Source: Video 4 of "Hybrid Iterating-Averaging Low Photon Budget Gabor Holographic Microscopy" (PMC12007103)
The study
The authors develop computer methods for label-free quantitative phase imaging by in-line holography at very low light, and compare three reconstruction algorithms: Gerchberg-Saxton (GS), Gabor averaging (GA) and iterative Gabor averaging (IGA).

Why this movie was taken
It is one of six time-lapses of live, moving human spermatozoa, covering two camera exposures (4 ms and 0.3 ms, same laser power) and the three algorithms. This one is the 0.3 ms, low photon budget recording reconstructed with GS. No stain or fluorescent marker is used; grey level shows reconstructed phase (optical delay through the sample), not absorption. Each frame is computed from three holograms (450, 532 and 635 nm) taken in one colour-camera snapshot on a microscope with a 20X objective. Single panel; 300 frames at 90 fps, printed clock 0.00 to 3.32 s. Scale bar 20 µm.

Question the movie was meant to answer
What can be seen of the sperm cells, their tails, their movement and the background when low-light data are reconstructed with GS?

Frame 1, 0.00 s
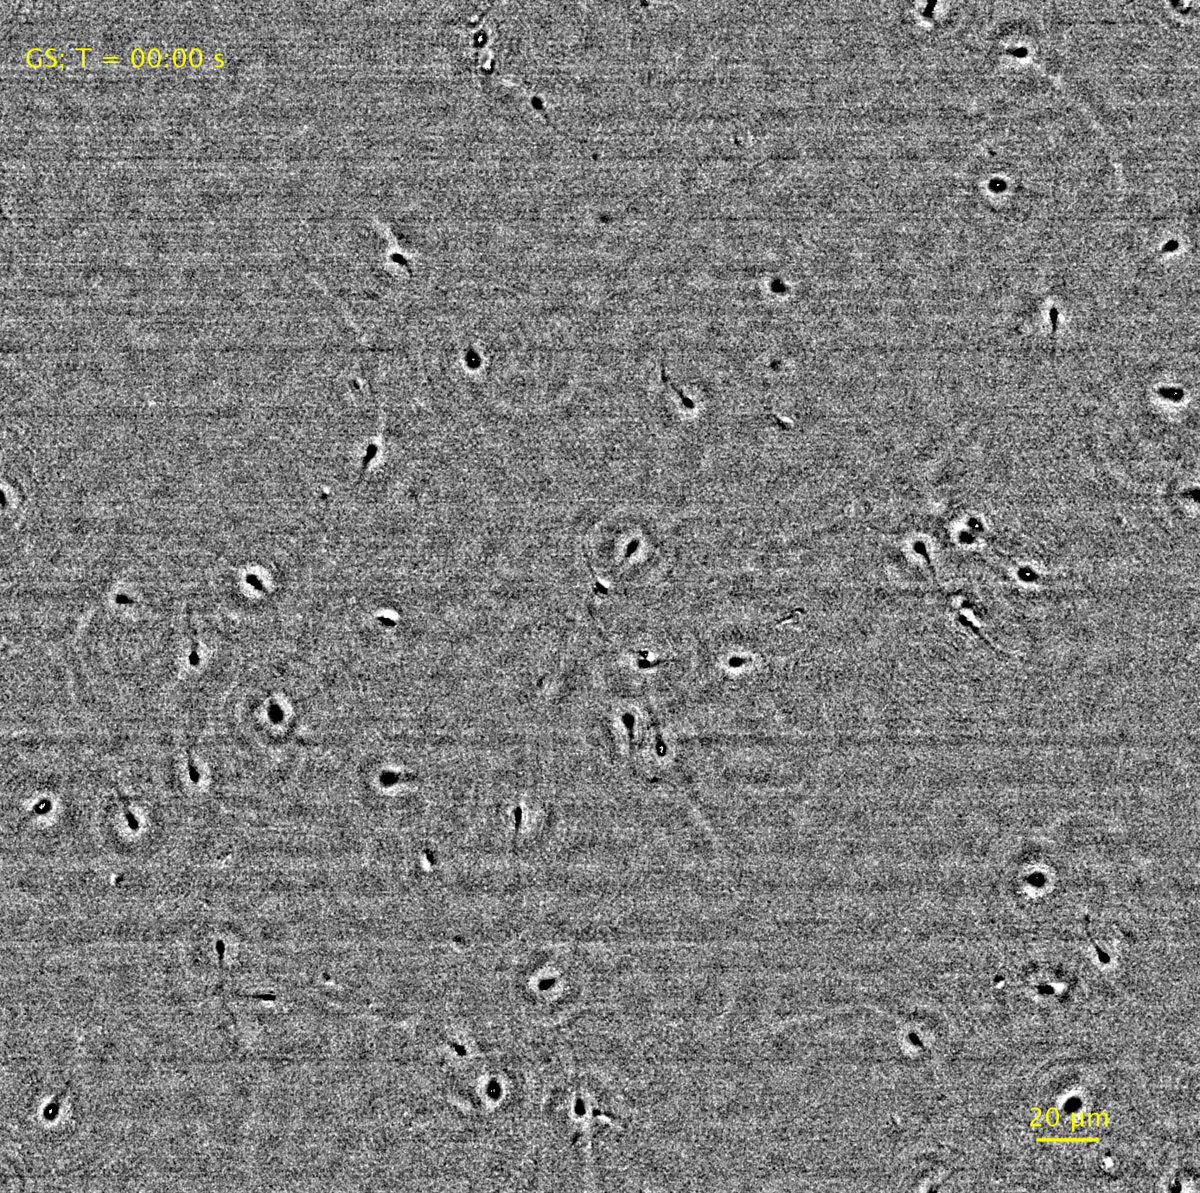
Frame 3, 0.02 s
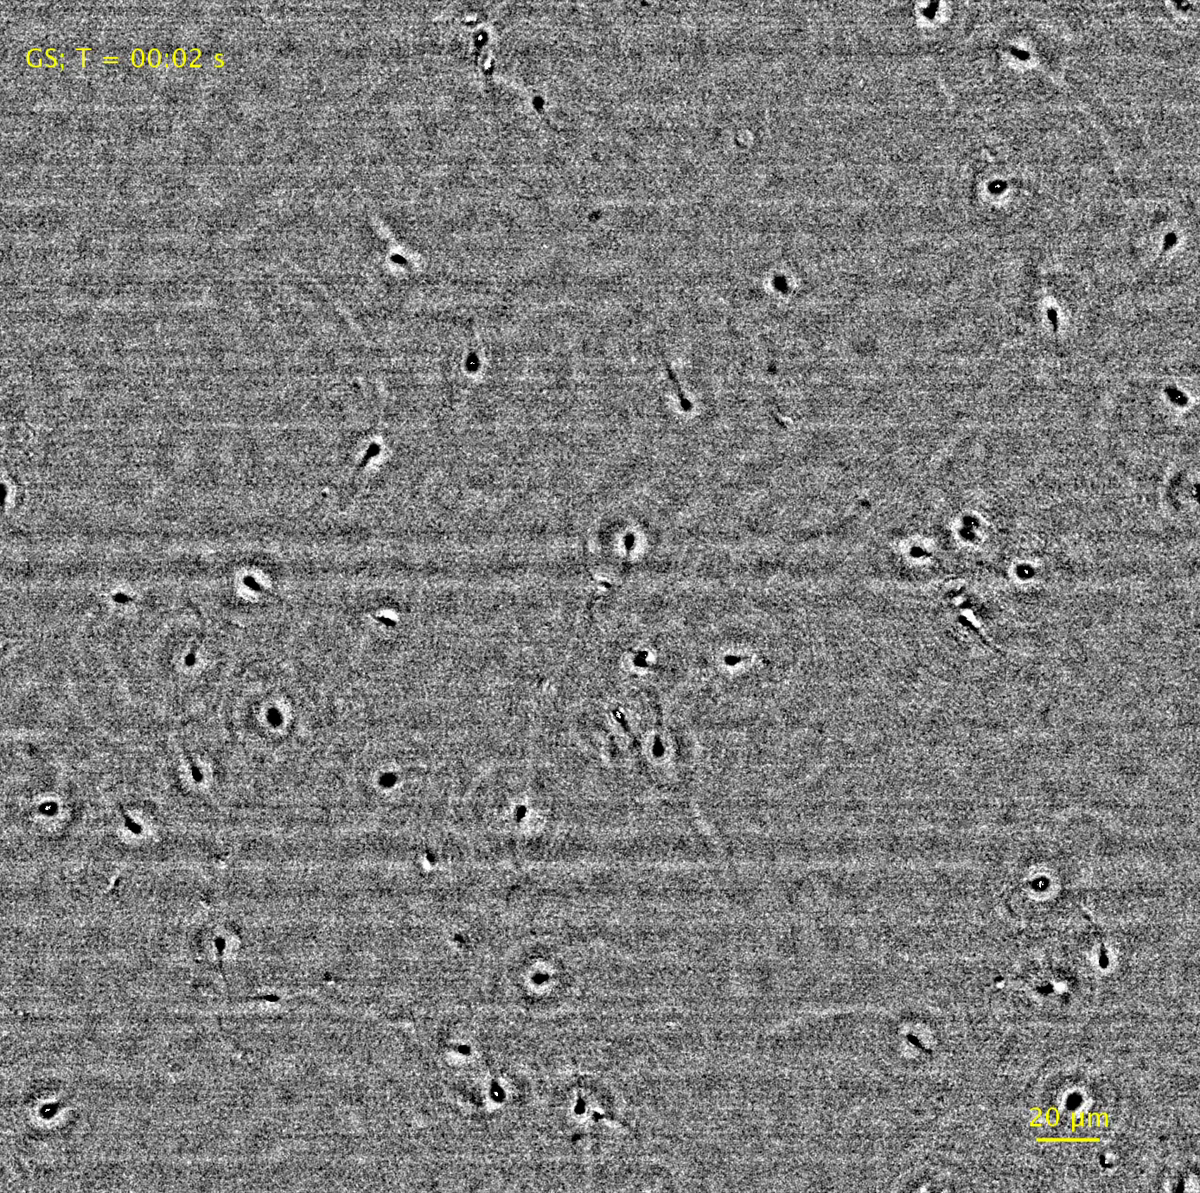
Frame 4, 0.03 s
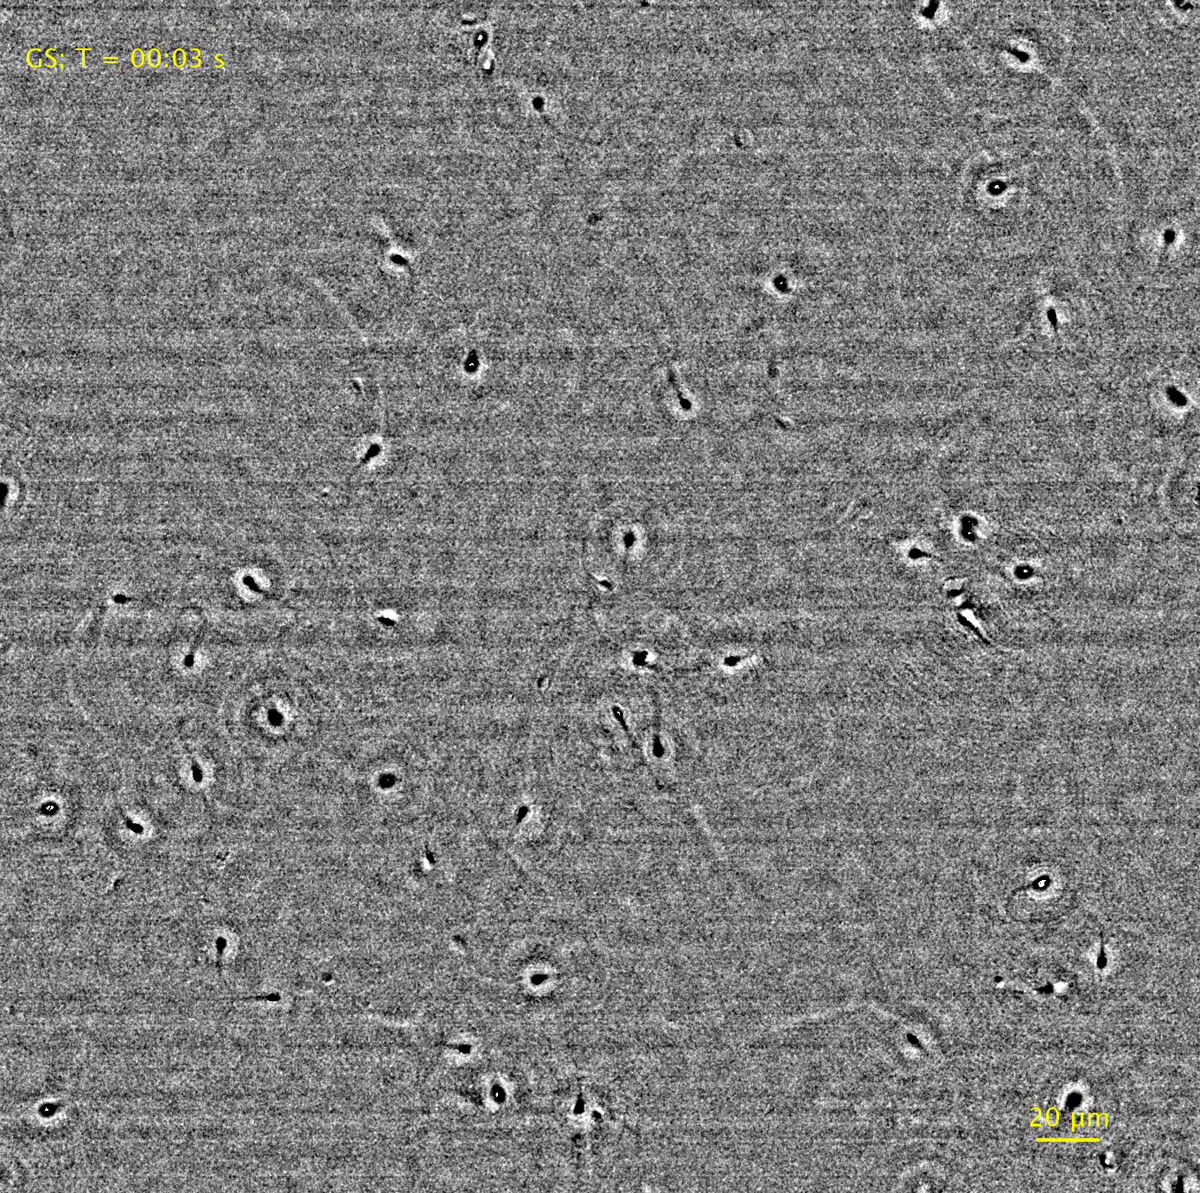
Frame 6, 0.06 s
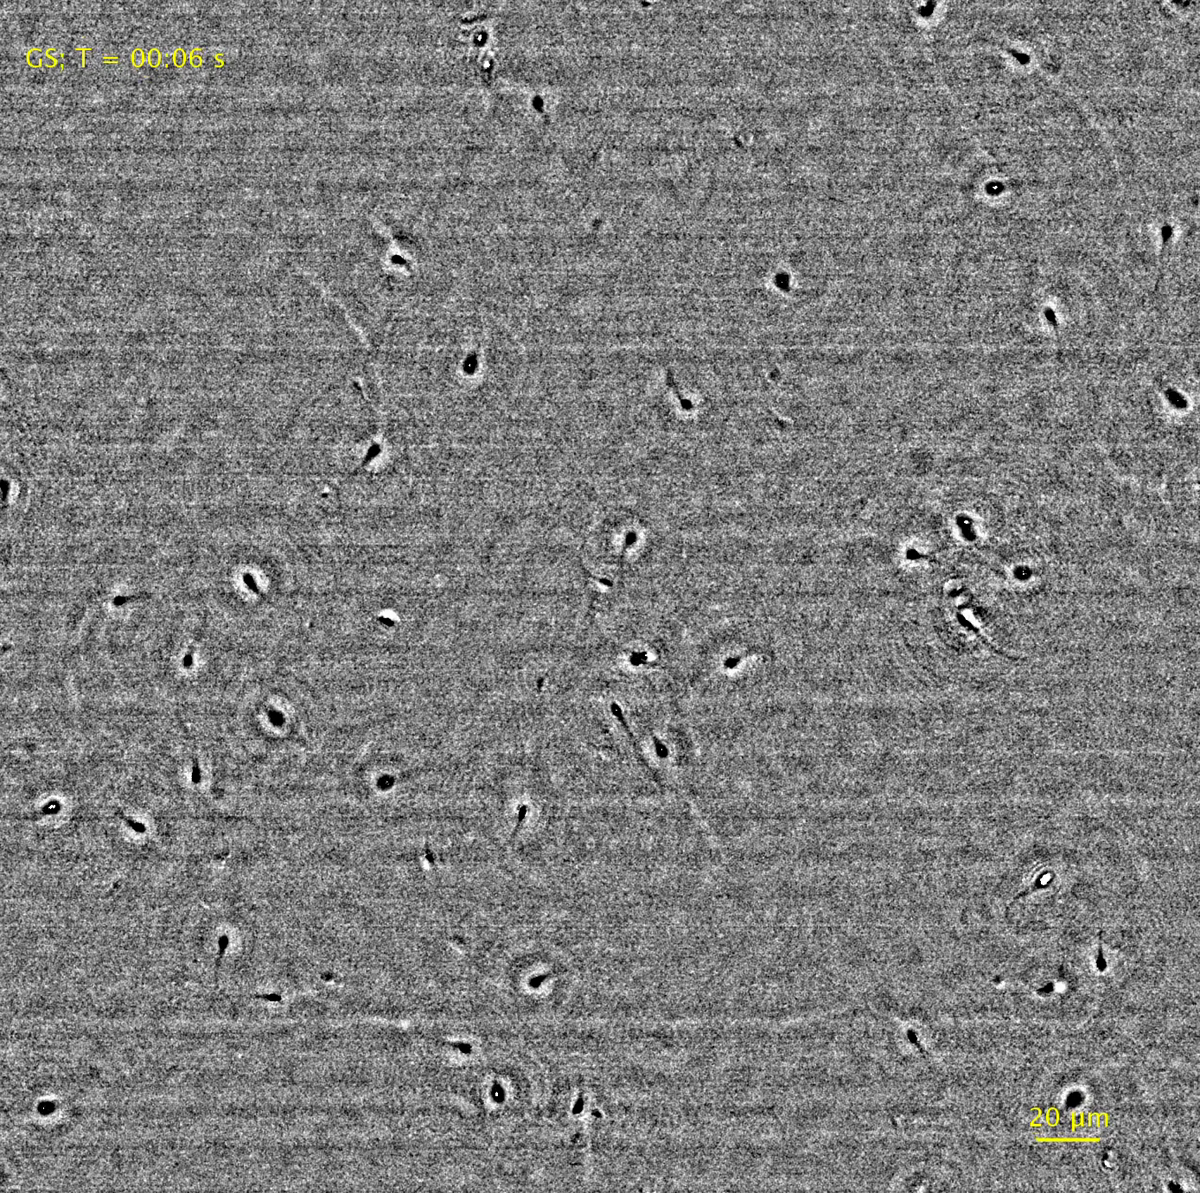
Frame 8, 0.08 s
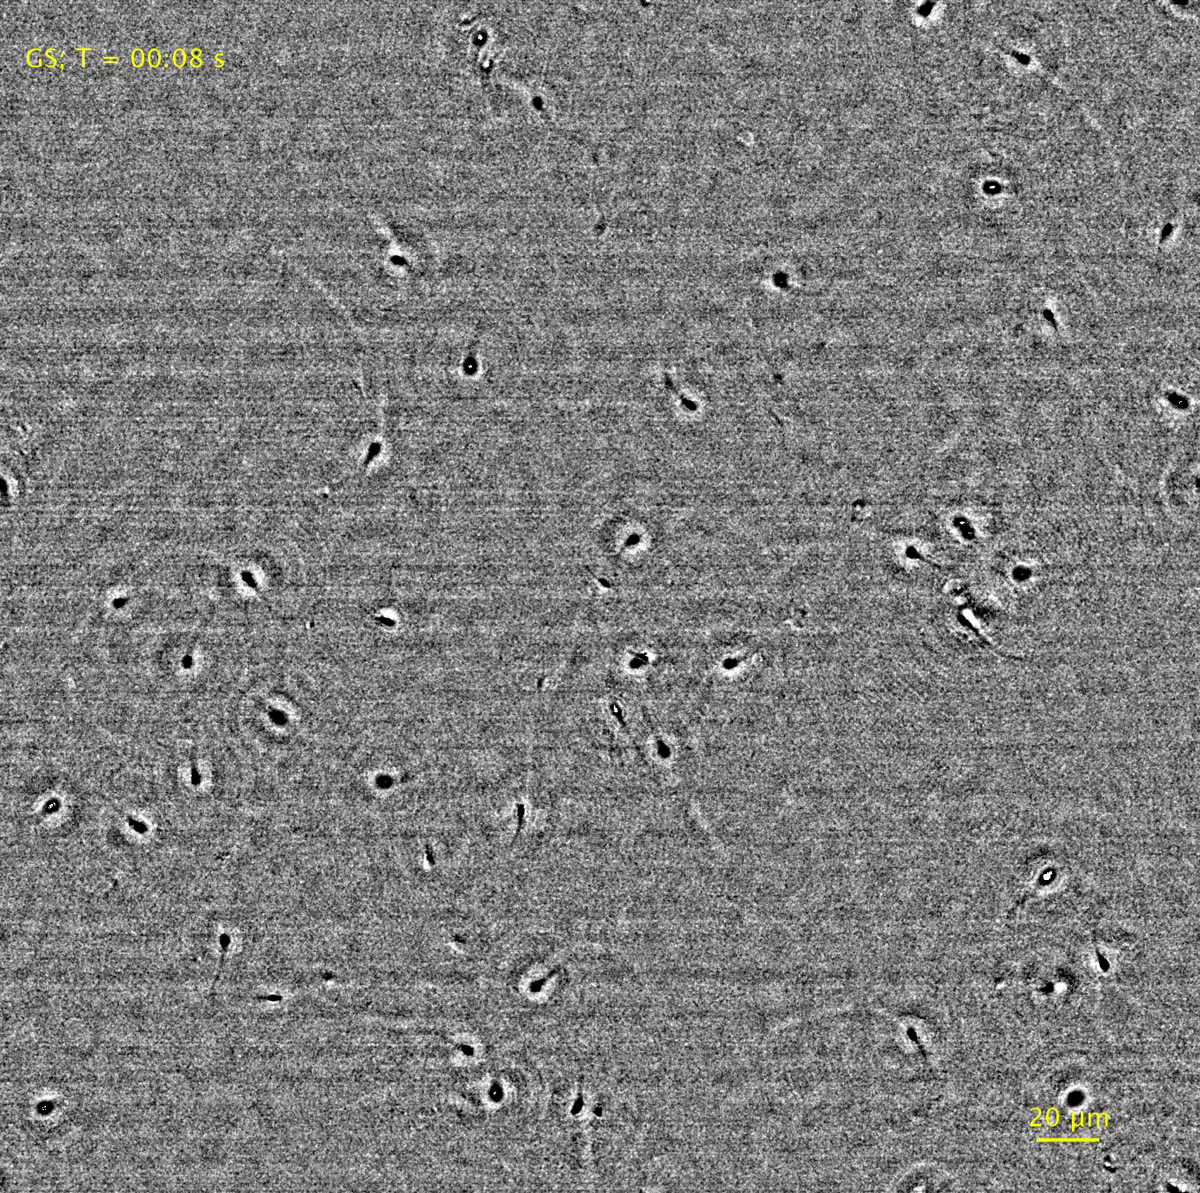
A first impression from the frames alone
A cell counted as stuck slowly rocks or pivots, with a cycle of about 2 s. Seen: the object keeps its place to within a few µm but is drawn as a dark/pale pair, and the side of the pale partner changes. It is above at about 0-0.2 s, below at about 0.94-1.23 s, to the left at about 1.6-1.8 s, above again near 2.0-2.2 s and below again near 2.84-3.12 s. If the pale partner is the whole-recording average, as the ghosts suggest, the dark image is the present position, so the object swings about its mean and repeats after roughly 1.8-1.9 s of printed clock (longer if missing frames are added). Inference: a tethered sperm with a weak beat could pivot about its attachment, or neighbours' flow could rock it. It may be alive rather than dead. The notes explained the paired image but not its alternation. Only about two cycles are visible.

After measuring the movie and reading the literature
One stuck sperm rocks and bends very slowly
One human sperm that stays in place in this recording is not still: its head rocks and its curled tail opens and closes about once every two seconds, which suggests, but does not prove, a weak live tail beat.

One sperm that stays in place through this recording is moving, and its projected shape changes. What is not shown comes first: no test says whether it is alive, flow around it was not measured, and depth was not reconstructed.

The first reader saw a slim dark object whose pale partner changes sides. That is right at every stated time, in three of three reconstructions of the same raw data. The partner is explained by the authors' subtraction of the 300-frame average to remove immobile cells. A still cell would cancel; this one does not.

The head swings through about 4 µm and its axis through about 30 degrees. Between frames 119 and 120 the median step of objects in the field jumps from 0.37 to 4.7 µm, which fits 13-19 missing frame intervals. Allowing for that, a cycle takes about 2 s. Only about 1.7 cycles were caught.

Averaging frames reveals a tail curling left and over the head. It moves about 1 µm either way, with extremes later further along: frames 166 to 201 over about 16 µm in IGA, similar in GA, less orderly in GS. A second method agrees in IGA (r=0.98 and 0.93) but fails in noisy GS (r=0.08 and 0.00). If the cell pivoted rigidly in the plane, the tail should move about twice as far and peak near frame 85 or 260. Simple pivoting is therefore disfavoured. This rests on one cell and one raw recording.

A weak, slow tail beat in a live anchored cell is the best explanation, about 65% likely. Passive flow and slow three-dimensional wobble remain open. Stage drift cannot explain head and tail moving out of step, but the x course correlates with several immobile spots (|r| up to 0.85), so some shared x shift is possible and the sideways motion should not be trusted.

Elsewhere, 1 of 12 tracked objects in this recording has the 2 s cycle. In an independent 4 ms recording, 2 of 10 fitted anchored objects move slowly and regularly, at 0.85 and 0.97 Hz; none clearly at 0.5 Hz. Their tails were not tested.

The paper's text, Figure 6 and supplement discuss image quality, not this. Tethered human sperm are known to carry base-to-tip waves at about 20 Hz and to revolve at 0-0.5 Hz, and human beat rates are quoted from 0 to 30 Hz. A feebly moving sperm is ordinary. What is left is one slow example, and a caution that average-frame subtraction does not equal removal of immobile cells.

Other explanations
1) Rigid in-plane pivot about an attachment, the reader's wording: about 8%. Against: rigid prediction fails in timing and size. For: the head swing alone looks like a pivot at the neck, and the head fit is imperfect.
2) Passive rocking by flow from neighbours: about 12%. Against: smooth slow course and ordered tail lag. For or open: no flow measured; correlation with passages was not tested beyond nearest-blob distances, which were 24-45 µm in eight of ten 30-frame blocks but 12 and 6 µm in two, possibly fragments of the same cell.
3) Out-of-plane wobble or roll of a curved cell, foreshortened: about 12%. One-axis roll would not give a progressive lag; two-axis wobble could. No z data.
4) Stage or registration drift as the main cause: about 2%. Against: head and tail move out of step; another anchored cell, E, has y motion of only about ±1 µm without this course; of 17 immobile spots most share little of the y course (three-component R2 0.02-0.55). Against my reading: two spots reach 0.46 and 0.55, and the target's x course correlates strongly with several spots and with E (|r| 0.74-0.88, both signs). A shared shift in x, perhaps across the gap, is therefore possible, so the x displacement and the open loop should not be read as cell motion.
5) Subtraction artefact alone: about 1%. A still cell would cancel; but subtraction does bias centroids and tail position.

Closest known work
Nearest, opened at passages: PMC5680276. Human sperm tethered by the head carry midpiece-to-tip waves at about 20 Hz and revolve about the tether at 0-0.5 Hz. Same: anchored human sperm, base-to-tip order, slow rate in the same range. Differs: there the slow part is rotation driven by a fast beat; here no fast head motion is detected and the shape itself changes slowly. Left as new: only this single slow case in semen seen through average-frame subtraction.
Opened at passages: PMC10916019. Human beat range given as 0-30 Hz, with a 0-2 Hz band; forces on a cantilever, no slow tail wave described in the passages read.
Not opened, abstracts only in searches: PMC8159377 (tethered mouse sperm), PMC6613345 (human waveform capture), PMC8249298 (3D holographic beat). Established knowledge: weakly beating, non-progressive sperm are a standard semen category.

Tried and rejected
Reading the 2 µm snap at frame 119/120 as a jerk: rejected, it is a recording gap. Short-track gap estimate failed. Fixed-window ridge radii jumped between diffraction rings and tail; continuous tracking helped only at 209-272 deg. Direct extremum regression failed in GS. Single-sinusoid fits after detrending gave 130 frames for the target and poor fits (R2 below 0.4) for most 4 ms cells, so they do not rank beat rates well. Seven searches found no closer case; titles and abstracts only, so weak evidence.

